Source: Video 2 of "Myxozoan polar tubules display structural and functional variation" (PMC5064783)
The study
Myxozoans are microscopic parasitic cnidarians. Their spores carry polar capsules, stinging organelles that each hold a coiled, inverted tubule. The authors stain the capsule content, trigger firing and film it in myxospores of three Myxobolus species.

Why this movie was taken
It is a close-up companion to Video 1, showing Myxobolus klamathellus myxospores taken from a cyst in a blue chub, dried and rehydrated. Toluidine blue labels the anionic poly-γ-glutamate content of the capsules; 0.1 M NaOH is added to induce discharge. Single panel, colour light microscopy; the methods give about 12 frames per second on average for colour clips. A red circle marks a capsule about to discharge. Scale bar 5 µm. No clock is seen in the two frames checked, and many file frames are repeats, so playback speed is unsure. The movie opens with a title card naming M. klamathellus; faint text overlapping it seems to name M. cerebralis, probably an editing leftover.

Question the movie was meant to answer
What do the tubule and the stained capsule content do when a capsule is triggered?

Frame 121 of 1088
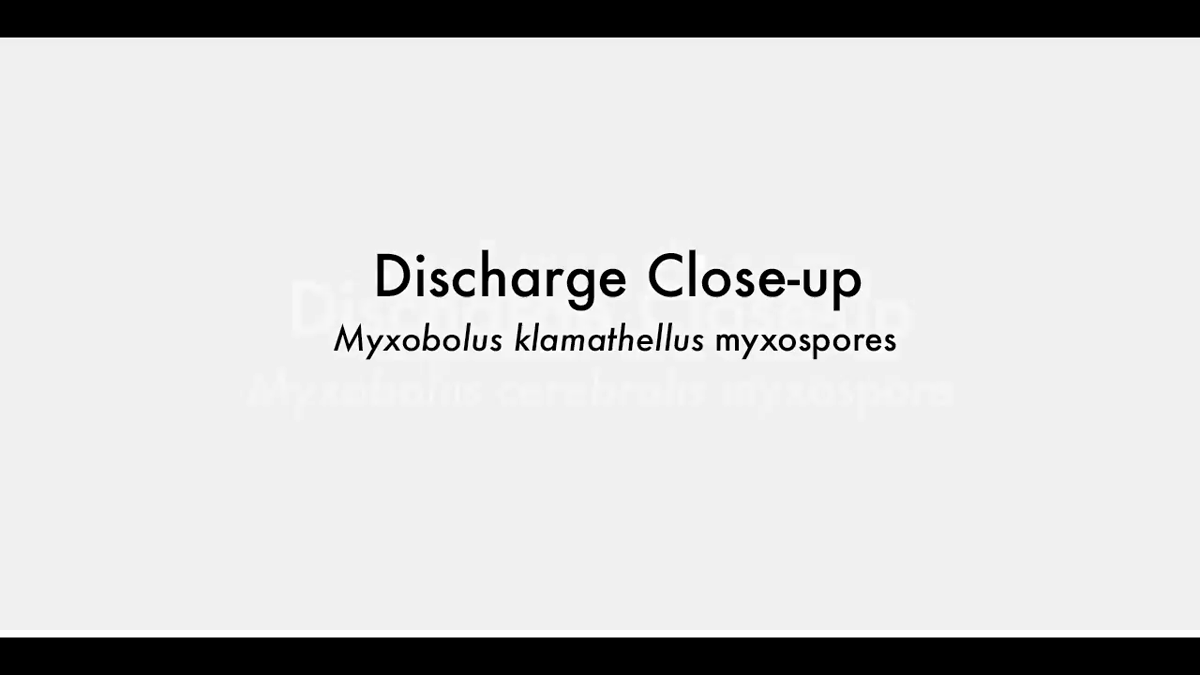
The Myxobolus klamathellus myxospore is a resting stage built from a few cells: hardened valves enclose an infective sporoplasm and, at the anterior end, typically two polar capsules. Each capsule is a secretory organelle made by a capsulogenic cell and is homologous to the nematocyst of other cnidarians. Its stiff wall holds a tubule that is coiled and turned inside out, closed by a plug at the spore apex. In other cnidarians, poly-γ-glutamate and its counter-ions build a high osmotic pressure; on triggering, the lid opens and the tubule everts, inner surface outward. In myxozoans the everted tubule is thought to anchor the spore to its next host, for Myxobolus usually an annelid.

Toluidine blue binds the anionic poly-γ-glutamate, so the stain can report whether this polymer stays in the capsule, enters the tubule or leaves through it. NaOH is an artificial trigger, probably disrupting the plug or the capsule's ionic balance, so it tests the discharge machinery rather than host recognition. Drying and rehydration may also have killed the spore's cells; firing would then need only stored energy.

No spore is visible yet: the title card only names the species, so the capsules' state before triggering remains unknown.

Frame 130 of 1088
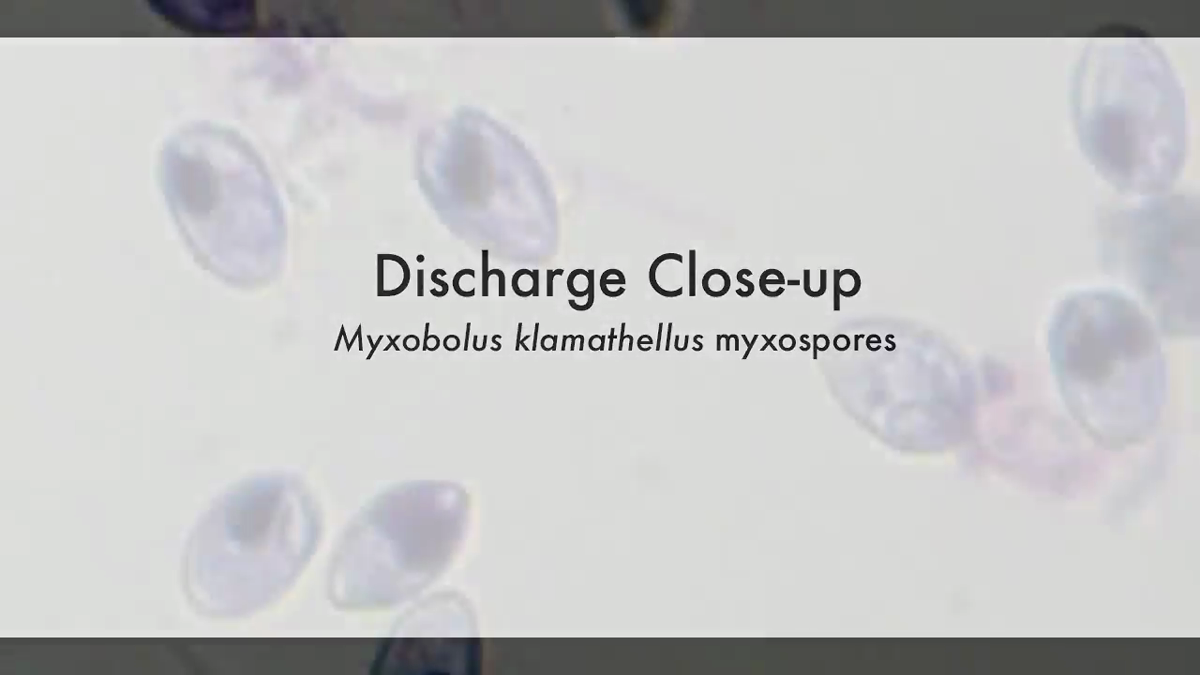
The myxospores now come into view, and most still hold poly-γ-glutamate in at least one polar capsule: toluidine blue is concentrated in a compact body at one end of each, while the rest of the spore, where the sporoplasm lies, stains weakly. Their smooth oval valves have kept their shape through drying and rehydration.

The capsules within a spore do not all look alike. One spore has a two-lobed stained mass, probably both capsules loaded. Several others show a single stained capsule beside a paler area, which could be a partner that has already fired and lost its polymer, one the dye never entered, or simply one hidden by the spore's orientation. Another spore lacks any strongly stained capsule and lies against diffuse stained material, perhaps released content, though cyst debris would also bind the dye.

No capsule discharges here; the spores appear through a fade, so stain intensity cannot yet be compared over time.

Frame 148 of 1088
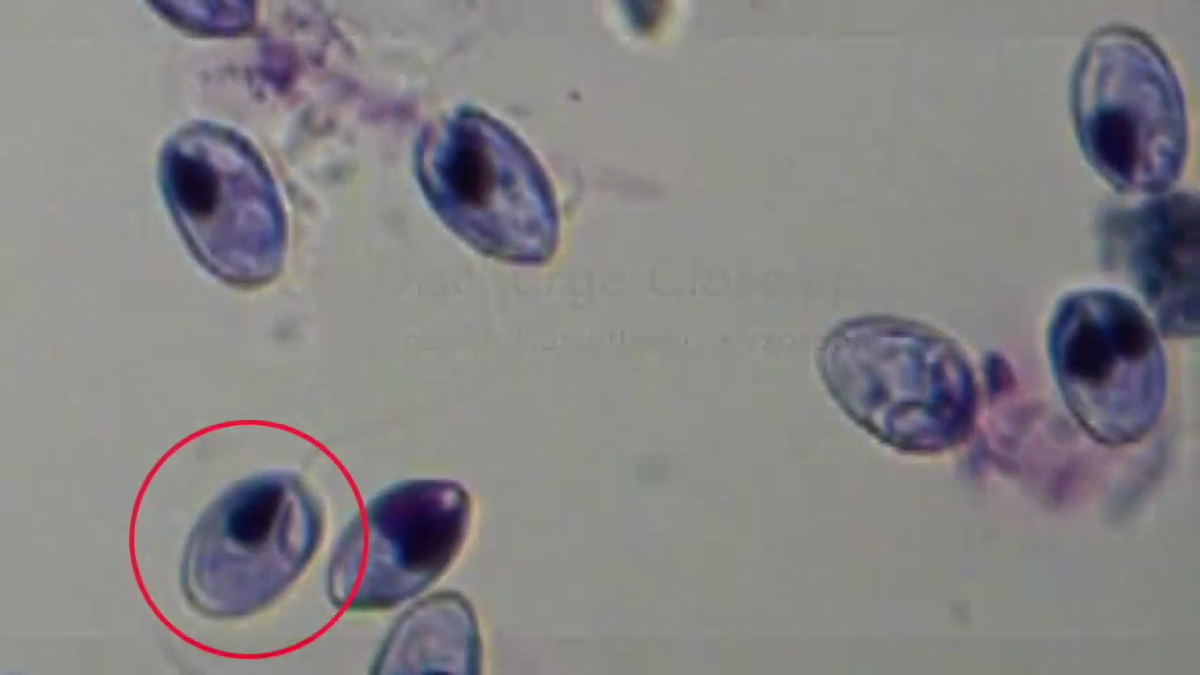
No capsule fires in this interval. The marked spore is still primed: one polar capsule holds dense poly-γ-glutamate, and no stained tubule leaves its apex. The spores seem to darken only because the title fades, so this is not dye uptake.

Beside the loaded capsule, the marked spore shows a pale, elongated, sharply outlined body, most likely its second capsule. A faint, almost unstained thread also leaves the spore's apex. It is probably this partner's spent tubule, already cleared of polymer, so earlier discharge now looks likelier than a hidden partner or failure of the dye to enter. If the partner has emptied, its wall kept its form without the polymer, as expected of a stiff capsule; in other cnidarians, cross-linked minicollagens provide that strength. A spore across the field carries two stained lobes, probably a fully loaded pair.

Neighbours sharing one medium can therefore differ in capsule state, and so can two capsules within a spore. Each capsule probably has its own firing threshold, set by its plug, wall and access to alkali.

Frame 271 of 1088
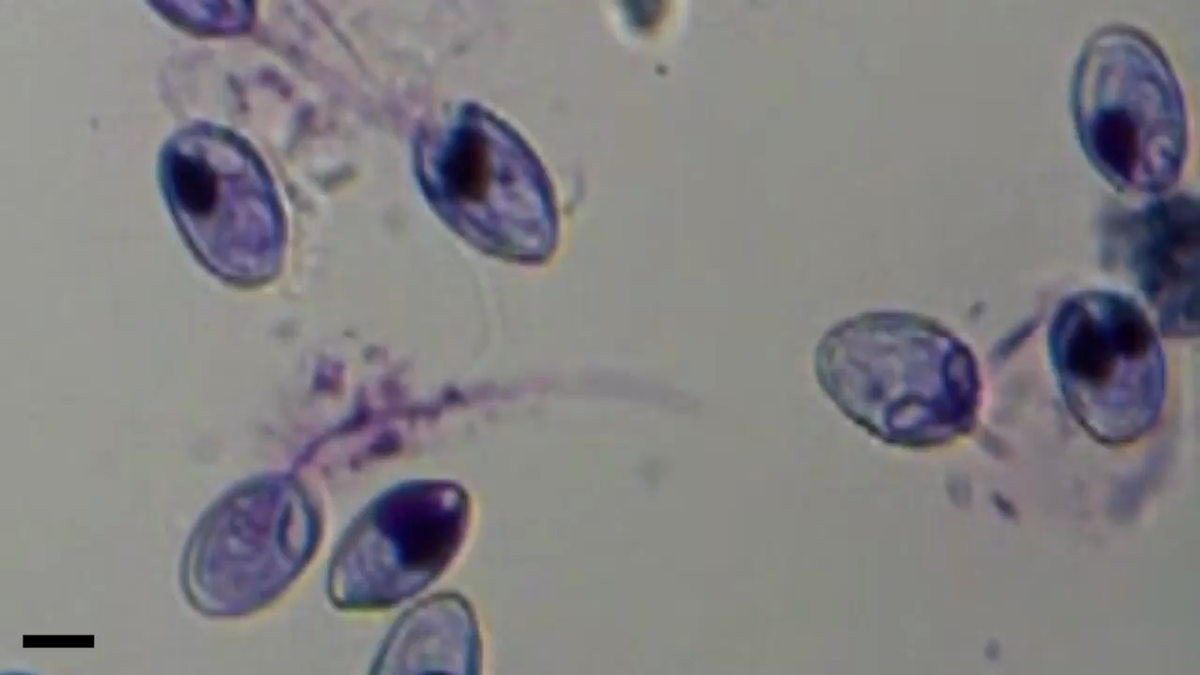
The marked capsule fires: its tubule everts, the stored poly-γ-glutamate follows it out, and the tubule then shortens sharply. One original exposure shows no new tubule, the next shows about 44 µm of it and the one after about 67 µm, so eversion takes roughly two exposures or less. The capsule keeps about two-thirds of its stain at 44 µm and a little over half at full length. Pressure probably drives the extension, with swelling, hydrating polymer filling the lumen and continuing to leave afterwards.

Stained tufts next appear along the proximal shaft and grow into granules and a diffuse cloud as the capsule empties. This suggests polymer escapes through the tubule's sides, by pores or by alkali-damaged wall; sticky clumps are a plausible alternative to true wall holes. Meanwhile the tubule falls in steps to about 31 µm of visible length, then bends and pales toward its tip. Elastic recoil as pressure is lost is the likely cause, with tilt or defocus possibly adding to it.

The spore keeps its shape and its loaded neighbour stays primed. Stained haze beside the pale spore across the field thins by about half, as expected of polymer released shortly before the clip.

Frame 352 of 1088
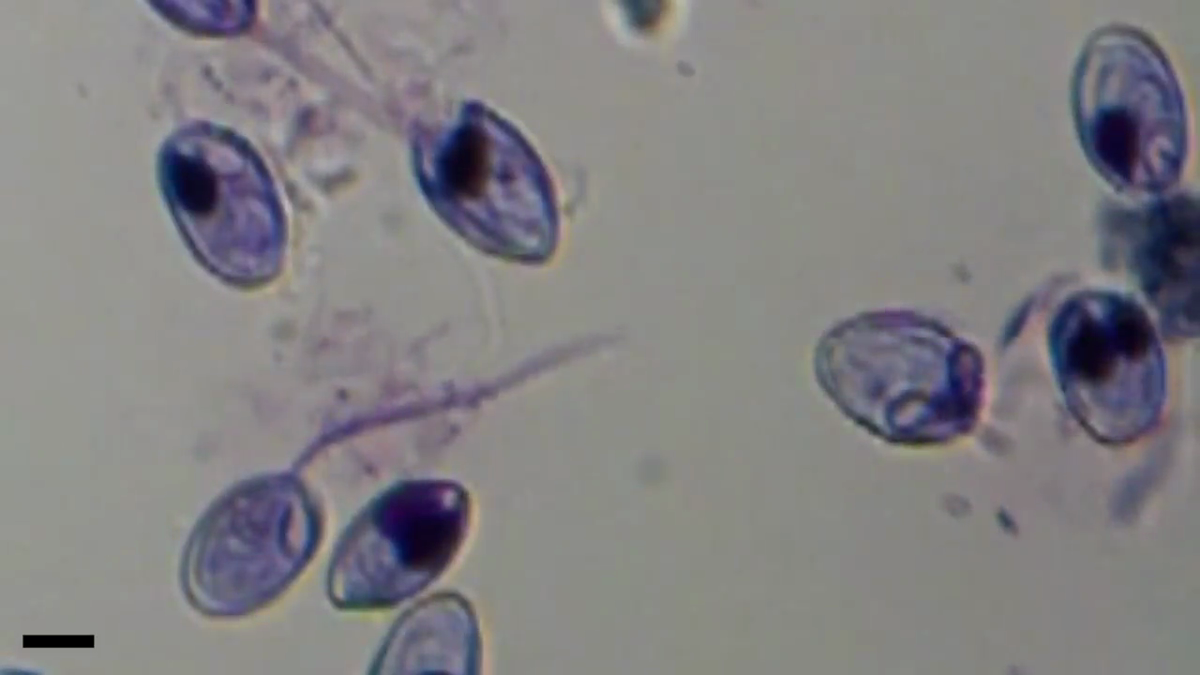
The discharged tubule is now relaxing rather than everting: it swings about its fixed base at the spore apex, straightens and looks shorter, about 25 µm of visible length against 30 µm at the start of the interval. The capsule holds no stained mass to drive further extension, so elastic recoil of the wall as pressure falls is a likely cause; tilting out of the focal plane or fluid flow could also contribute.

Poly-γ-glutamate that escaped disperses at the same time. The clumps along the shaft break into smaller granules and a faint haze, as expected if the hydrated polymer dissolves and diffuses away, though dye loss in alkali could look similar. The tubule stays stained, fairly evenly in its proximal part, so some polymer remains inside or on its wall. Its distal part is sharper again, so the earlier fading was at least partly defocus.

No other capsule visibly fires; the loaded neighbour remains primed.

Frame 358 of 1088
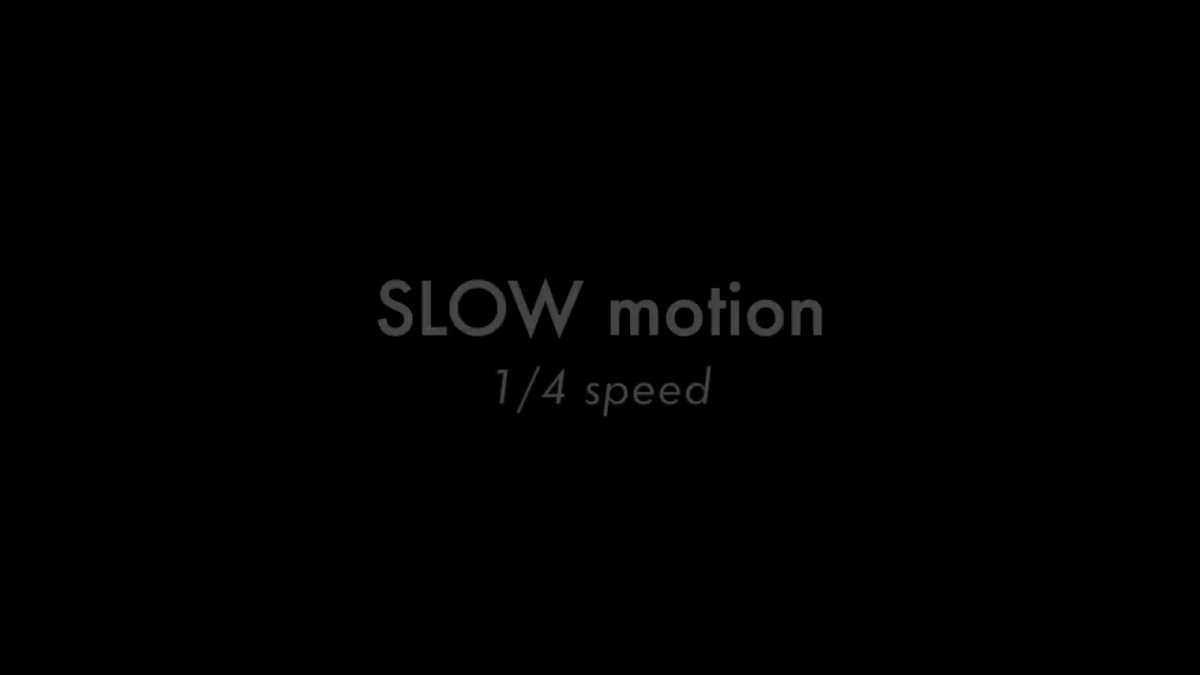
The discharge sequence stops here with the capsule spent; a title card announcing quarter-speed footage replaces the spores, so this interval shows no new biology. What follows is probably a replay of the same firing, and a matching eversion should not be counted as a second capsule discharging.

The slowed version can test the order of events inferred so far: whether the tubule is mostly everted before the capsule loses much of its poly-γ-glutamate, and whether stained polymer first appears at the tubule's tip or along its shaft. Release at the tip would favour flow through an open end, while release along an intact shaft would favour pores or a leaky wall. Slowing cannot resolve steps faster than the original recording, about 12 frames per second on average. In *Hydra*, the fastest nematocyst steps take under a microsecond, so an equally brief opening step here would be missed.

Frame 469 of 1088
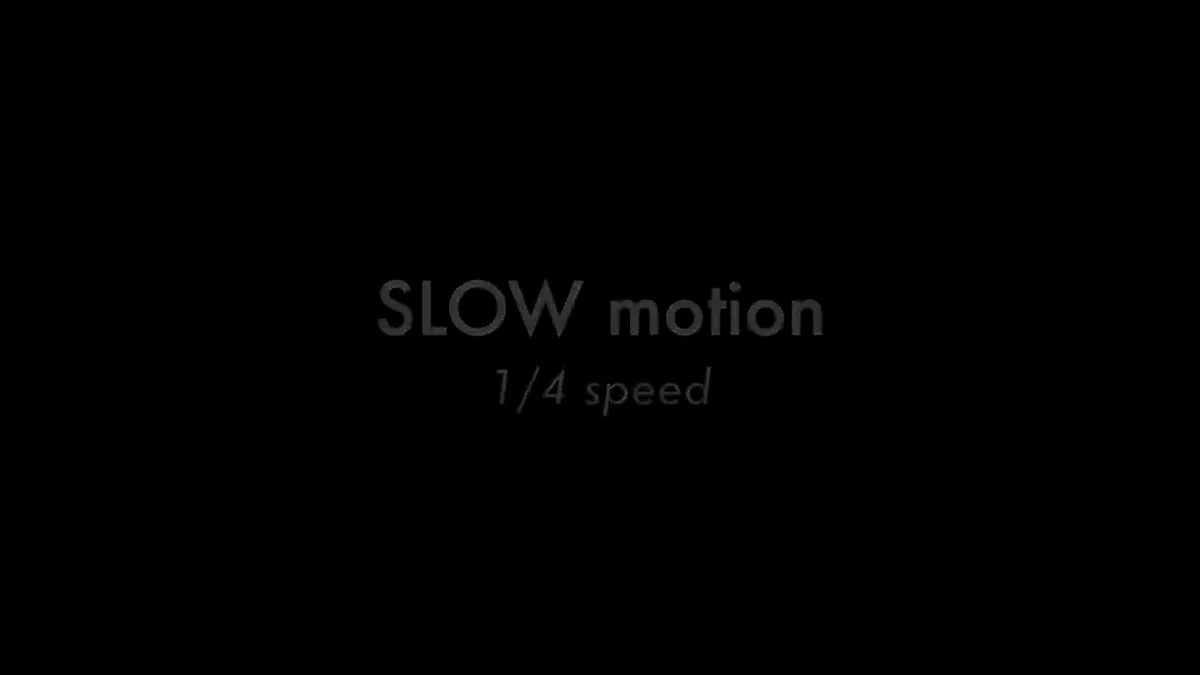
No spore or capsule is visible in this interval; only the quarter-speed title is shown, so the system gives no new evidence about discharge. The last observed state stands: one spent capsule with its tubule out, released poly-γ-glutamate dispersing, and a neighbouring spore still primed. Whether that neighbour fires later remains unknown, because the gap comes from editing and is not a measured waiting time in alkali.

If the spores return with the marked capsule loaded again, that will confirm a replay, since a fired capsule is a single-use organelle: other cnidarians replace spent nematocysts by making new ones, and nothing is known to re-invert the tubule and refill the capsule.

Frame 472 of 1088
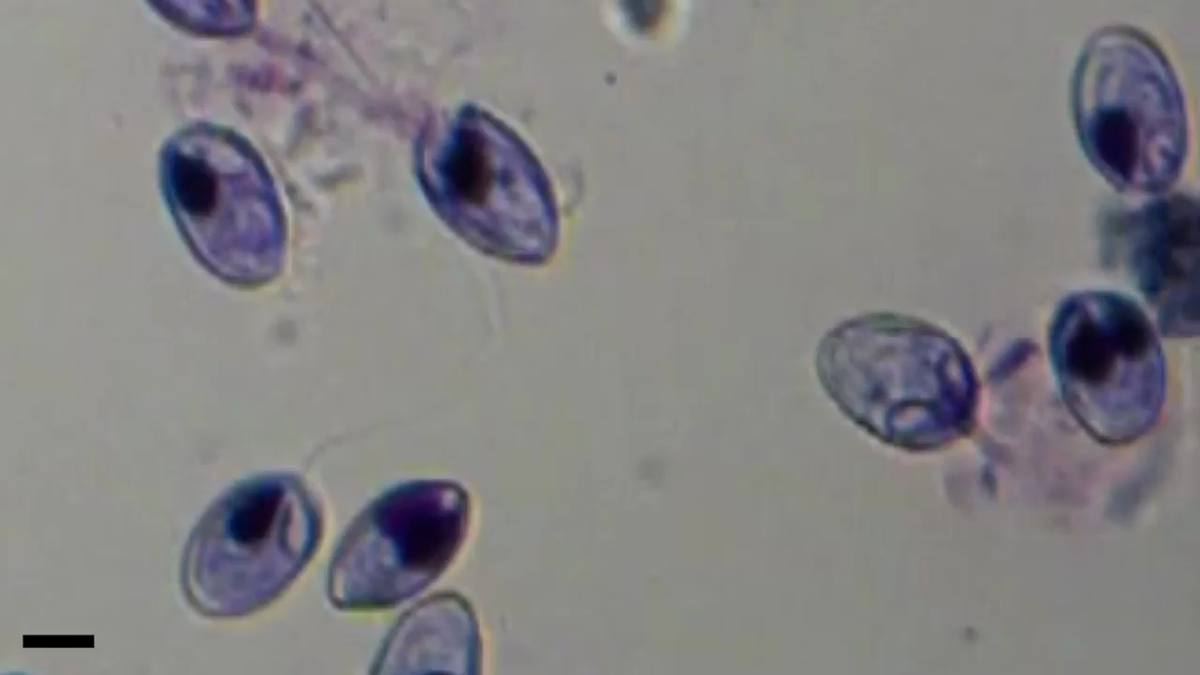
The marked spore is back in its pre-firing state, with one capsule densely loaded with poly-γ-glutamate beside its pale partner. The neighbouring spores and the loose stained clumps between them also return to an earlier arrangement. Released polymer would not gather itself up again, so this is a replay of the same discharge and not a second event. Nothing fires yet.

The frame strengthens the case that some capsules fired earlier. From the marked spore's apex a thin, almost unstained thread curves toward the posterior end of the spore above, about 20 µm in all if it is one continuous filament, as expected of the pale partner's tubule after its polymer has dispersed.

The spore near the two-lobed one, which lacked a strongly stained capsule, now shows two pale, outlined bodies converging on its apex, probably both its capsules, emptied. Stained clumps and haze lie just outside that apex. Much of that haze thinned during the first showing, so dispersing polymer is a better explanation there than fixed cyst debris, though debris could still contribute. The capsules' retained outlines again suggest that their walls outlast the loss of content.

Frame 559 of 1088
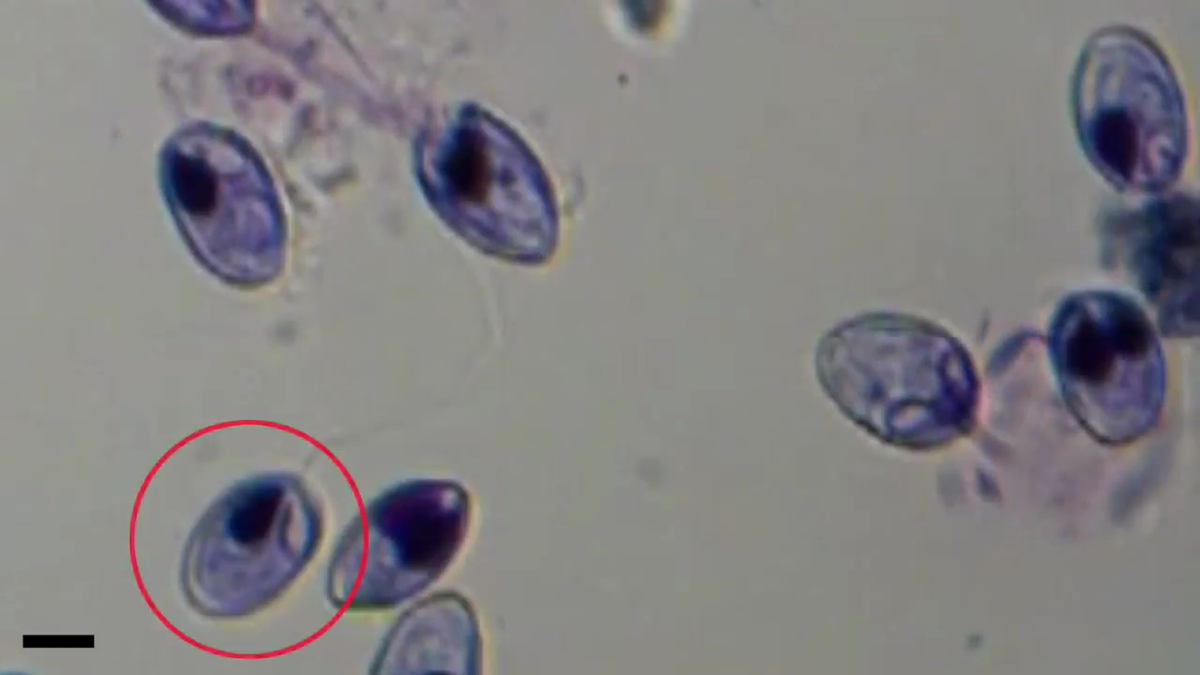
The marked capsule is still primed: its poly-γ-glutamate mass keeps the same size and density, and no new tubule leaves the apex. The capsule therefore shows no visible leak or gradual swelling before firing, suggesting that plug and wall hold until a threshold is passed. Smaller changes in pressure or ions would be invisible here.

The pale partner's thread keeps its course and its length of about 20 µm, becoming only a little clearer or fainter as focus shifts. That is near the 25 µm visible in the freshly fired tubule after relaxation, which fits a spent tubule that has shortened and come to rest; its capsule has no stained content left to drive eversion.

Outside the spore with two emptied capsules, stained clumps shift slightly and the haze thins a little. The interval holds only about five original exposures, so this small change does not mean slow clearance: it continues the thinning seen in the first showing and fits released polymer drifting away.

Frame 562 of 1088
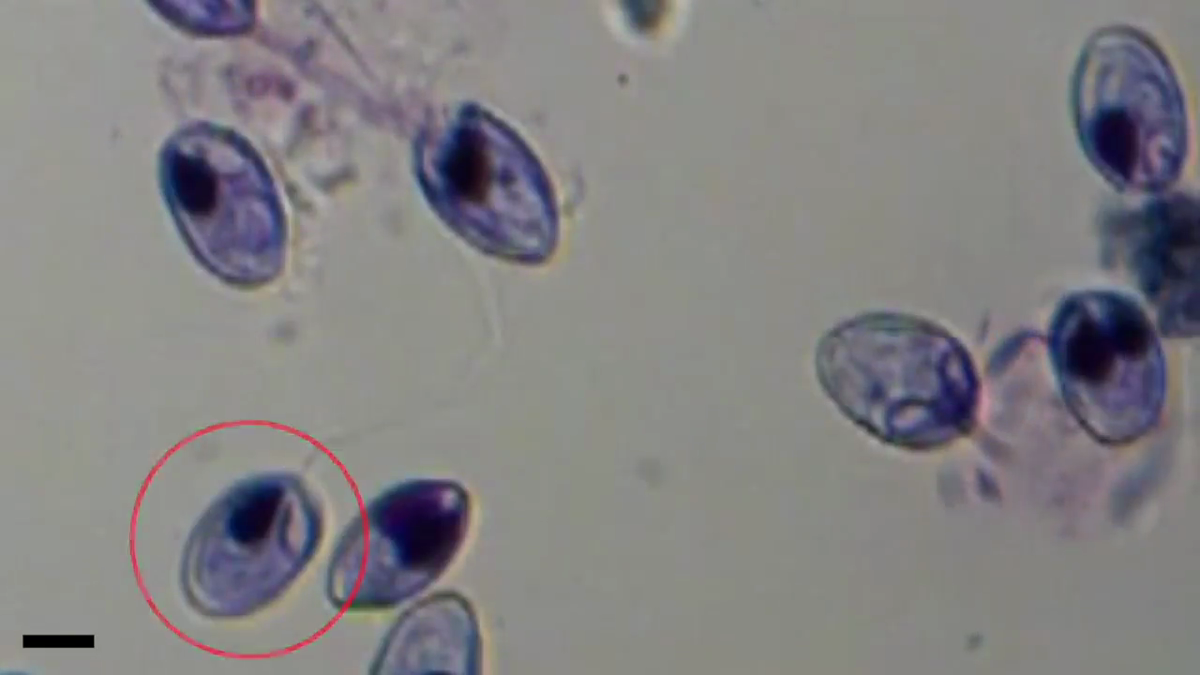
The system does not visibly change: the marked capsule stays primed, its poly-γ-glutamate still packed in one dense mass that tapers toward the spore apex, with no new tubule emerging. At quarter speed, these few frames probably span no more than one or two original exposures. They therefore only extend the quiet baseline slightly and cannot exclude ionic or pressure changes inside the capsule, or early loosening of the plug.

The pale partner's thread keeps the same course and visible length, which fits a spent tubule at rest better than one still everting. Neighbouring loaded capsules also hold their content, so there is still no sign of alkali firing the capsules together.

